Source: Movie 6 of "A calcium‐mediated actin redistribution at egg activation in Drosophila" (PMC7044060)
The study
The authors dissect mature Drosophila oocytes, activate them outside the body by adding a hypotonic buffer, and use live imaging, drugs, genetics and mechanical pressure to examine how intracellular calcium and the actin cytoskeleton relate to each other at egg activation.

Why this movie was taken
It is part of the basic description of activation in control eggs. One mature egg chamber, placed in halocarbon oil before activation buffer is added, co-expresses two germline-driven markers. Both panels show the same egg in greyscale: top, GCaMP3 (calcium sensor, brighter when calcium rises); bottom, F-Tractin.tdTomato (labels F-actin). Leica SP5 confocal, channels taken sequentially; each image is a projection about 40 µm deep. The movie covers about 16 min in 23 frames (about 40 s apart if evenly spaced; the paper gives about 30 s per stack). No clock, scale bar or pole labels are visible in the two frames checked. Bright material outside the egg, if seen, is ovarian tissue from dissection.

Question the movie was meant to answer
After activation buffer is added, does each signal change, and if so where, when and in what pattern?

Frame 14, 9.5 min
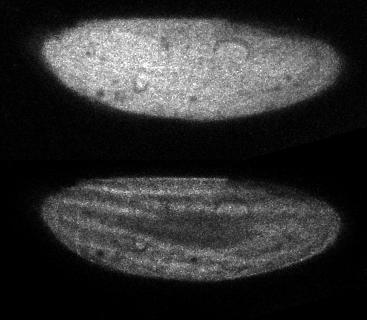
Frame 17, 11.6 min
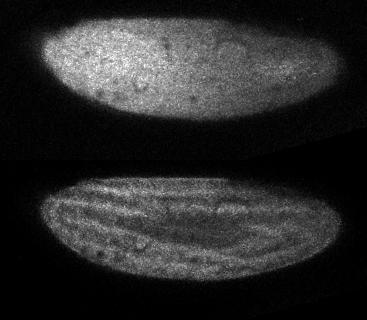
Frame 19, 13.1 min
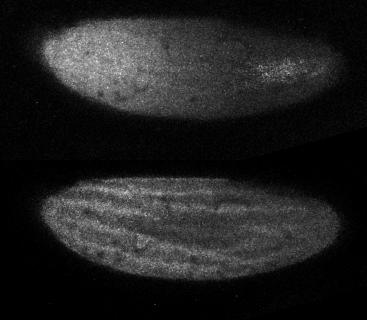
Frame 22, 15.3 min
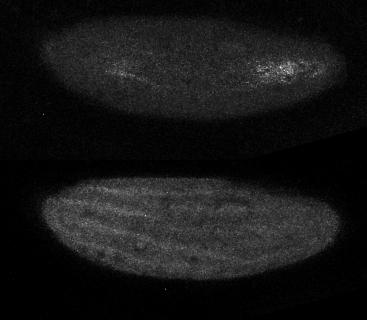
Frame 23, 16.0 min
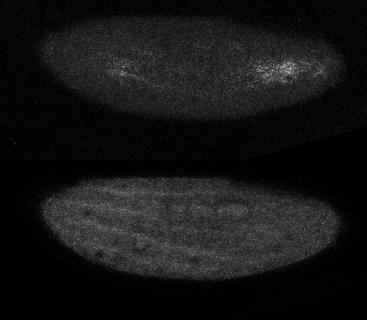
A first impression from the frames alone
A grainy calcium patch persists and brightens at the posterior after bulk calcium has cleared. Frames: a speckled patch emerges by 11.6 min as posterior cytoplasm dims. It stays fixed in place, and its core brightens at about 13.8-15.3 min while the cytoplasm around it is low and steady. It has no bright counterpart in F-Tractin, and it neither spreads nor starts a second wave. Unmasking of a static bright spot does not explain the late brightening. Inference: local Trpm entry may continue where the egg presses on the coverslip, ER clusters or the cortex may release calcium repeatedly, or there may be a small leak. That it stays confined suggests the surrounding cytoplasm is refractory after the first wave.

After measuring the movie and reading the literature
Grainy green patches remain after the calcium wave
In one fly egg, two fixed grainy patches stay bright in the calcium channel after the wave has faded, and the posterior one brightens slightly, but the movie cannot tell lasting local calcium from other green material uncovered as the egg dims.

What is seen: as the activation wave clears from this one egg, a speckled patch is left near the posterior, about twice as bright as its surroundings. It stays in place, its grain repeats from frame to frame (r 0.77), and F-Tractin shows no bright counterpart. The first reader missed a second, weaker patch with a thin line near the anterior, seen as that end clears. The two lie at the ends of the mid-egg strip dim in F-Tractin.

The count is small and partly unfavourable: 1 of 1 egg in activation buffer, and 0 of 2 other GCaMP movies, which used other solutions. Fig 3a shows the same egg, so it is not a repeat.

What is not tested is whether the patch is calcium. There is no egg without GCaMP, no calcium-insensitive green marker, no single-plane series and no block of calcium entry or release after the wave. 

The late rise is real: 72 to 81 over frames 19-23 in the main part with flat flanks, and 4.6 grey levels over the wider patch (95% interval 3.2-6.3). The reader is right that a constant bright spot does not explain it. Whether the patch first emerges or is uncovered is unresolved. In a maximum projection constant spots can hide under brighter cytoplasm, and an initial fit supported that. With the spot map held out, a source growing from frame 14 and added to the bulk fitted frames 14-18 better (rms 0.9 or 2.0, against 5.6 or 3.7). That counts against my preferred reading. So does frame 1, where the site is at background, although the egg shifts soon after.

In favour of non-calcium material: fixed micron-scale grain; green autofluorescent yolk granules and residual oil droplets reported by the same laboratory; and a fixed grainy patch in Movie 9, which shows only a red actin marker. In favour of calcium: it is green only and rises late, pressure gives confined calcium without a wave in this paper, and Movie 10 shows late local GCaMP spots that fade without another wave; those look smooth, but my grain score did not separate the two kinds.

I put non-calcium material at about 50%, lasting local calcium at 35%, and GCaMP bound to or near organelles at 15%. Repeated release and a refractory surround are not shown. The paper prints the patches in Fig 3a without mention in the passages read. Nearest opened work is PMC4400597; only persistence after the wave would be new.

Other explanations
(a) Lasting local cortical calcium, by Trpm entry or store release where the egg meets the glass: about 35%. For: GCaMP channel only; absent before the wave; real late rise; growing additive source fits frames 14-18 best; needle pressure gives confined calcium with no actin change and no wave (Fig 4c); in Movie 10 local GCaMP spots appear late in recovery (frame 23) and fade by about frame 30 without another wave. Against: fixed grain, where the Movie 10 spots look smooth by eye; absent in 2 of 2 other GCaMP movies.
(b) GCaMP held in, on or near calcium-rich organelles, or clumped: about 15%. For: fixed grain, green only, absent at first. Against: nothing measures it.
(c) Flicker from repeated release: not shown. Patch variance 224-290 at mean 79 exceeds bulk (134 at mean 98), but maximum projection suppresses bulk noise, so the comparison is unsound.
(d) Bleed-through, saturation, noise, drift: not supported.
(e) Refractory surrounding cytoplasm: untested.

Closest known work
Nearest: PMC4400597 (opened). Same: pressure gives a confined local calcium rise without a wave; calcium can rise again after recovery in water; green autofluorescent yolk granules. Differs: reports return to basal with no further transients after AB, and no lasting grainy patch in passages read. Left as new if this is calcium: its persistence after the AB wave.
PMC7044060 (source, opened): patches printed in Fig 3a, not discussed; Fig 4c is the local pressure response.
PMC8331238 (opened in part): local rises from needle or injected oil, partial waves, oil droplets on eggs; no lasting grainy patch in passages read.
PMC7252351 (opened in part): Plc21C and wave incidence; no patch in passages read.
Kaneuchi 2015 and Hu & Wolfner 2019 were not found and the JoVE protocol was unavailable: not read.

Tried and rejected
Unmasking as the main explanation of emergence: withdrawn as a finding. My first fit used frames 21-23 for the map; the held-out fit favoured a growing additive source in frames 14-18. 
Grain score as a way to tell patch from calcium spots: rejected. Main movie late 4.4, Movie 10 spots 7.7 (positive control), Movie 10 after spots 3.0, Movie 8 late 2.3; the score finds both kinds, so smooth versus grainy rests on the images. 
Flicker by variance: unsound. 
Choosing bright pixels: biased (picks from frames 22-23 rise 103 to 134; picks from 19-20 stay 114-123), so whole-region means were used.

